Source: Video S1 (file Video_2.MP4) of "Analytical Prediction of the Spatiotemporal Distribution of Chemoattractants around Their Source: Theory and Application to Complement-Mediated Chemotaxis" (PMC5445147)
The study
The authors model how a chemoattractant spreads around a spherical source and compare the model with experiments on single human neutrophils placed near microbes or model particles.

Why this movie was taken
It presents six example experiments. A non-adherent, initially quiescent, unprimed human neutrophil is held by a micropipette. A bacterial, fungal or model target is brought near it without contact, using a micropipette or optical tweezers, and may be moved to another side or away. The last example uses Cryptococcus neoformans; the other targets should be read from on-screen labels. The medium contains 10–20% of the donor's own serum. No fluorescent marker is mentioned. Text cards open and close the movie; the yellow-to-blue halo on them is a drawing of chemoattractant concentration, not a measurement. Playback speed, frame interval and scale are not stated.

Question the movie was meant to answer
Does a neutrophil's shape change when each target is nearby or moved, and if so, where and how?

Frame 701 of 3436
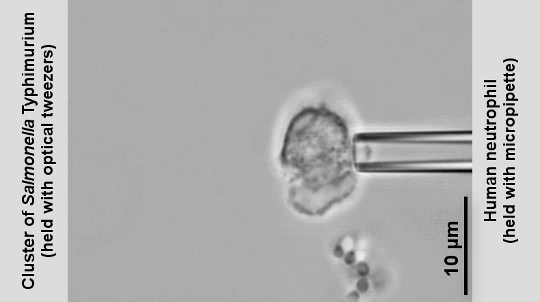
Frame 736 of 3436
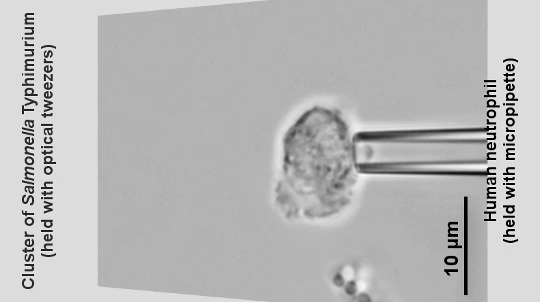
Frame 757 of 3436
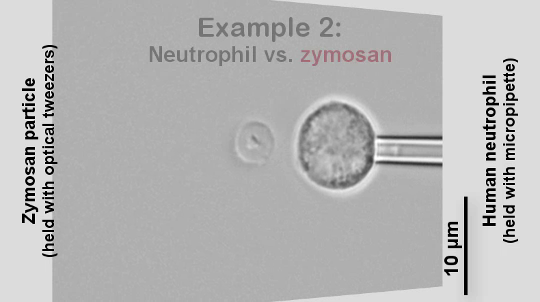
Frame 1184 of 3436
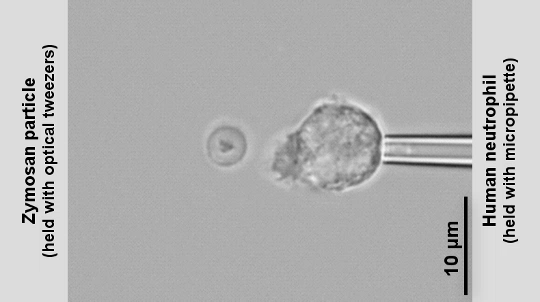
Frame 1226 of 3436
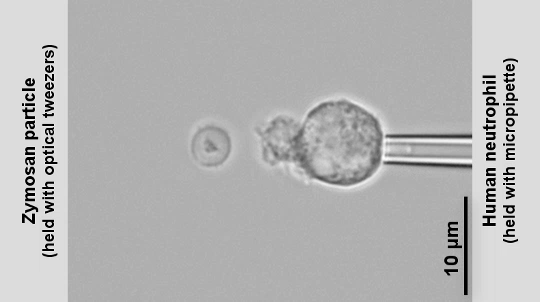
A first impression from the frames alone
Two fronts coexist during a switch: the new front begins before the old one is gone. Seen: a new cap or ruffle faces the moved target while a remnant of the old front survives elsewhere on the same cell. The Coccidioides cell at 1855 has a clear lobe toward the fungus plus a ragged rim on the free side; at 2148 it has a broad new ruffle and a small knob opposite; the beta-glucan cell at 2493 has a thin new cap with the old bulge still present. Earlier notes record that the zymosan and Coccidioides cells at other turns became nearly round first. Established: polarity models usually include global inhibition (tension, or competition for limited components) that favours one front. Inference: in a suspended cell this inhibition is weak or slow enough for two fronts to overlap, and the mode of turning is not fixed by the target. Turn angle, lobe length at the time of the move, or time spent at the old side could decide it.

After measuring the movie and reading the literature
Turning neutrophils sometimes carry two fronts briefly
When a target is moved to another side of a held neutrophil, the cell starts a new protrusion while a separate old one is still visible in 5 of 19 moves, and otherwise sweeps its protrusion round or becomes nearly round first.

When a target is moved, a neutrophil must abandon one protrusion and build another. The first reader proposed that in all five responding cells the new front starts before the old one has gone, and that this reflects weak inhibition in a suspended cell.

Two tests matter and neither supports the mechanism. Inhibition cannot be tested here: there is no actin or tension readout and no adherent comparison. The simpler idea I favoured, that overlap occurs when the new front starts early, came out null: median lag 18 frames in four overlap turns and 21 in nine others (p = 0.39). The texture measure also failed to separate the groups (p = 0.12, or 0.88 normalised).

What is seen is narrower. Scoring 19 moves by eye, unblinded, I find clearly separated old and new protrusions in 5 of 19, in 4 of 5 cells: Salmonella 523-541 and 685-697, zymosan 1093-1117, Coccidioides 1831-1849 and beta-glucan 2491-2497. Three moves are contiguous sweeps. Eleven are near-round, leave a small knob or are ambiguous. Candida shows none, and the cited zymosan 1172 and Coccidioides 2148 frames are weak.

The best case is the zymosan cell. At the 1078 turn both poles carry texture (22.2 and 12.8, then 18.6 and 13.5 um2), whereas at the 976 turn they cross near the quiescent background. Both are 180-degree turns by one cell, so target type and angle alone do not fix the mode; what does is untested.

One withdrawal event is a useful control. The beta-glucan lobe collapses from 23.6 to 4.8 um2 with no new front and leaves a lasting knob. Retraction therefore did not need a competitor in that event, and a surviving knob is not evidence of a second active front. My inference is that retraction and initiation are separate local processes that sometimes overlap, at about even odds. Passive remnants and weak inhibition remain open.

The behaviour is largely in print. The source paper describes retracting the former pseudopod and forming a new one, or following a slowly moved target. Its Figures 1 and 2 show no transitions, and Figures 5 and 6 are simulations; the supplement holds legends only. The nearest paper, PMC4466529, states that cells retract the previous pseudopod while extending a fresh one. PMC3551912 says the new one arises from an unperturbed region, and PMC8595366 describes a tug-of-war between old and emerging fronts in HL60 cells. What is left is a modest, by-eye count of variation between turns. Repetition could not be tested, because the other movie opened is a simulation.

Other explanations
1. Weak or slow global inhibition in suspended cells lets two active fronts coexist. FOR: two ruffled lobes at zymosan 1093-1117 and Coccidioides 1831-1849. AGAINST: old lobes are mostly already shrinking; HL60 cells in channels also show tug-of-war between fronts, so suspension is not required; no inhibition was measured and no adherent comparison exists. About 15%.
2. Passive remnant: the old lobe is a leftover and only one front is ever active. FOR: a knob persists without a target (2617-2635). AGAINST: some old lobes still look ruffled, although bright-field cannot show actin turnover. About 25% for the long lobes, and likelier (about 60%) for small knobs.
3. Out-of-plane part of one continuous front. FOR: one focal plane and focus changes, especially in Salmonella. AGAINST: at zymosan 1093-1117 the lobes are about 180 degrees apart with smooth outline between. About 8% overall, higher in weak cases.
4. Editing or frame blending. AGAINST: overlap persists over successive changing frames, and repeated frames lie at clip starts and ends. About 2%.

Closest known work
Nearest: PMC4466529 (opened), same lab and assay with Coccidioides: the cell "retracted the previous pseudopod within 1-2 minutes while extending a fresh pseudopod toward the new target position". Same concurrency; the passages read do not score how often old and new are both visible.
PMC3551912 (opened): same lab, zymosan. The pseudopod did not gradually turn; the old retracted and a new one formed from an initially unperturbed region, at about 32 and 27 nm/s. No overlap analysis seen.
PMC8595366 (opened): HL60 reversal in channels. Cdc42 rises at the new front before it falls at the old, a tug-of-war between original and emerging front. Differs in cell line, confinement and optogenetic stimulus.
PMC10150694 (opened): competing HL60 fronts resolved late with mechanical stretching.
PMC10553818 (opened): local and global inhibition during reorientation; cites Gerisch and Keller 1981, not opened.
PMC4900667 (search abstract only): membrane tension prevents secondary fronts.
Left as new: only a by-eye count of turn-to-turn variation in five edited clips.

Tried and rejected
Lag hypothesis: overlap turns were expected to have a faster new front; measured lags did not differ (p = 0.39), and my by-eye lag of about 45 frames for zymosan 976 disagreed with the measured 21, so the lag claim was dropped.
Automatic overlap detectors: body-circle extents jumped when the fitted circle entered a lobe; angle-time peak counting fired on quiescent cells and merged cells with target pipettes. Neither was used.
Texture as a group classifier: did not separate clear from other turns (p = 0.12 and 0.88). It was not run on Candida or beta-glucan turns in that group test, because target pipettes enter the annulus.
Turn angle or target type alone as the determinant: contradicted by the zymosan cell. Target distance and path were not measured. Rates in seconds were not derived.

